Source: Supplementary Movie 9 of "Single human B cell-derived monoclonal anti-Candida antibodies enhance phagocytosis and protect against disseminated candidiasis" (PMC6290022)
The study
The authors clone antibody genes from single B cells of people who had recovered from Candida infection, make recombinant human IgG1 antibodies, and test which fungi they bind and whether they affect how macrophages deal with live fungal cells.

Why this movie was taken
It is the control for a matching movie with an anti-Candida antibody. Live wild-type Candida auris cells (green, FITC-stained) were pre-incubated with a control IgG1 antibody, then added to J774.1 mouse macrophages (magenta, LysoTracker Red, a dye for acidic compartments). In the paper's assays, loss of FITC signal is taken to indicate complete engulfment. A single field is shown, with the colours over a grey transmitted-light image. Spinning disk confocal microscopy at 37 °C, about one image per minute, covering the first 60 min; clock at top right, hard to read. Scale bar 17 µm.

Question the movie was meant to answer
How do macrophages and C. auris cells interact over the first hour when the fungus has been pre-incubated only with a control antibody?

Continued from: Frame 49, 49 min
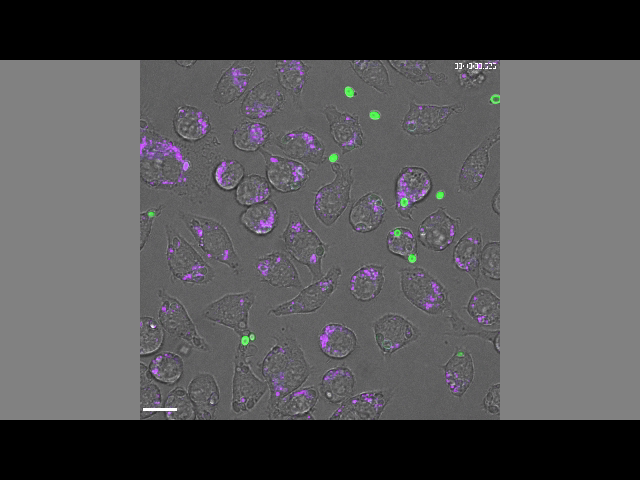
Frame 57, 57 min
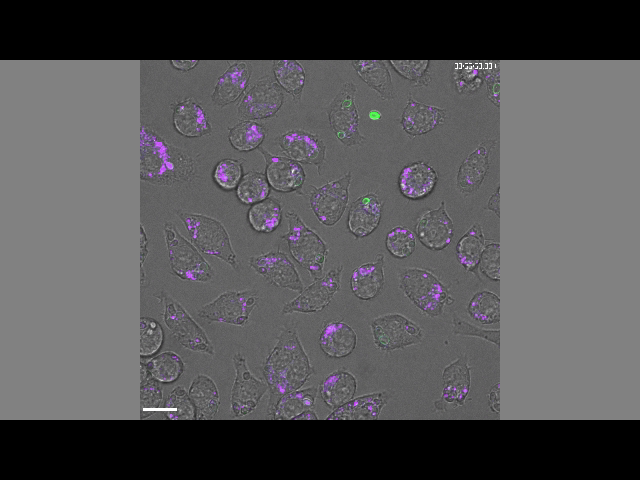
Macrophages clear most of the remaining in-focus yeast, and one cell can feed repeatedly. The once-spherical macrophage loses its held yeast and rounds by 52 min, sends a process to another at 53 min, draws it in by 54 min and is round again, without visible FITC, by 56 min. Round seems to be this loosely spread cell's resting shape, broken only to capture. The small rounded macrophage dims two yeast in turn; a third, bright at 56 min, disappears by 57 min, so its uptake is unproven.

A lower macrophage gives the clearest maturation sequence: its yeast is bright at 52 min, a ring at 53 min, nearly without FITC at 54 min as LysoTracker appears inside, and LysoTracker-filled from 55 min.

The central macrophage's outstretched process fails. Its yeast passes to the central-right macrophage, briefly loses FITC at 54 min while refractile, probably through focus, then lies bright over that cell and becomes a ring beside LysoTracker compartments. An upper macrophage, already holding a faint ring, likewise turns a second yeast from bright to ring within a minute.

Only one bright yeast is plainly free now, so encounter probably limits further uptake, although drift also removes yeast. Efficient feeding therefore occurs with only control antibody present.

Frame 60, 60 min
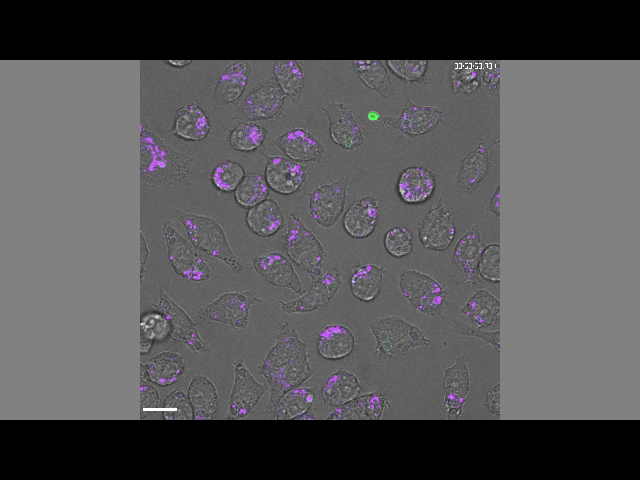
Macrophages finish nearly all the visible feeding within the hour. The central-right macrophage's newest FITC ring falls to a trace by 58 min and is lost by 60 min, while LysoTracker gathers at the same site, which supports sealing and acidification. The small rounded macrophage carries a fully bright yeast at 58 min that leaves only a trace at 59 min and nothing at 60 min. This may be a new catch or the third yeast back in focus, but either way enclosure is likely. The upper macrophage loses one of its two rings yet keeps the other, and the lower-right spread macrophage's faint ring still lacks a LysoTracker rim, so maturation differs within and between cells.

One bright yeast stays free, and the macrophage to its right extends a thin process toward it without contact. A left-edge macrophage abruptly becomes refractile and lumpy, perhaps contracting or injured.

Direct recognition, presumably without Fc help, thus supports efficient uptake. Whether a binding antibody speeds it needs the matching movie.

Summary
J774.1 macrophages capture *C. auris* yeast one or a few at a time. Ruffles and processes find a yeast, the cell draws it over its margin, and FITC then falls in place from solid body to ring to trace, usually within one or two minutes. This fits phagosome sealing and early acidification. Uptake was under way by 2 min, and many early contacts failed. Yeast arrived faster than they were eaten at first: bright in-focus yeast rose from about 24 at 3 min to 40 at 11 min. The central-left macrophage showed a clear sequence: capture at 9 min, a faint ring at 10 min and a LysoTracker outline at 12 min, probably early lysosomal fusion. Uptake spread through 14–18 min and was strongest around 25–28 min; bright yeast fell from about 24 at 25 min to 7 at 30 min. Cells that had fed took more, and the central-right macrophage took at least five yeast by 60 min. From 33 to 49 min some approaches failed while feeding continued, and at 60 min one bright yeast remained plainly free. Drift and focus also removed yeast from view, so that near-clearance is not all engulfment.

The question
With only control antibody present, macrophages bind, engulf and begin to acidify *C. auris* within the hour, probably through direct recognition. Reaching and stably holding a yeast looks slower than FITC loss, which often takes about a minute. The movie answers this clearly in kind but only partly in rate. The best evidence is 9–12, 12–16, 19–23, 31–34 and 52–56 min. Free yeast keep nearly full FITC for over half an hour, so bleaching is not the cause, but yeast outside cells in the lower half dim reversibly around 14–28 min, so FITC loss alone would overcount engulfment. One field with drifting yeast gives no reliable rate, and the movie does not show the receptors used. In the matching AB119 movie the yeast start in clumps, some already on macrophages, and bright FITC area falls below a tenth of its start by about 18 min. That suggests faster clearance, but the different yeast supply and clumping prevent a fair comparison.

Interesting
Phagosome maturation varies. LysoTracker followed FITC loss by about one to three minutes in several cells, close to published medians of 2 min for *C. albicans* and 4 min for *C. glabrata* (PMC9589029). Yet the lower-right spread macrophage, which took the first cluster, had at most a partial rim early on and a faint FITC ring without a continuous rim from about 25 to 60 min. Few acidic compartments, fungal interference or focus could explain this; overall LysoTracker signal also fell by about 40% by 33 min. I am moderately sure of the difference, less of its cause. Test it with pH-ratiometric yeast and LAMP1 imaging in z-stacks.

LysoTracker filled two yeast-sized bodies rather than rimming them, at 41–49 and 54–60 min. In *C. albicans*, penetration marked dead cells (PMC4324242), so these yeast may have been dead or permeable. Confidence is low to moderate. A viability dye and live versus killed yeast would test it.

One macrophage settled from suspension at 4 min, stayed mostly round, and broke that shape only to extend and capture, clearest at 52–56 min. A poorly spread cell can therefore feed. Confidence is moderate, from one cell. Actin and membrane reporters, with myosin inhibition, would test how it does so.

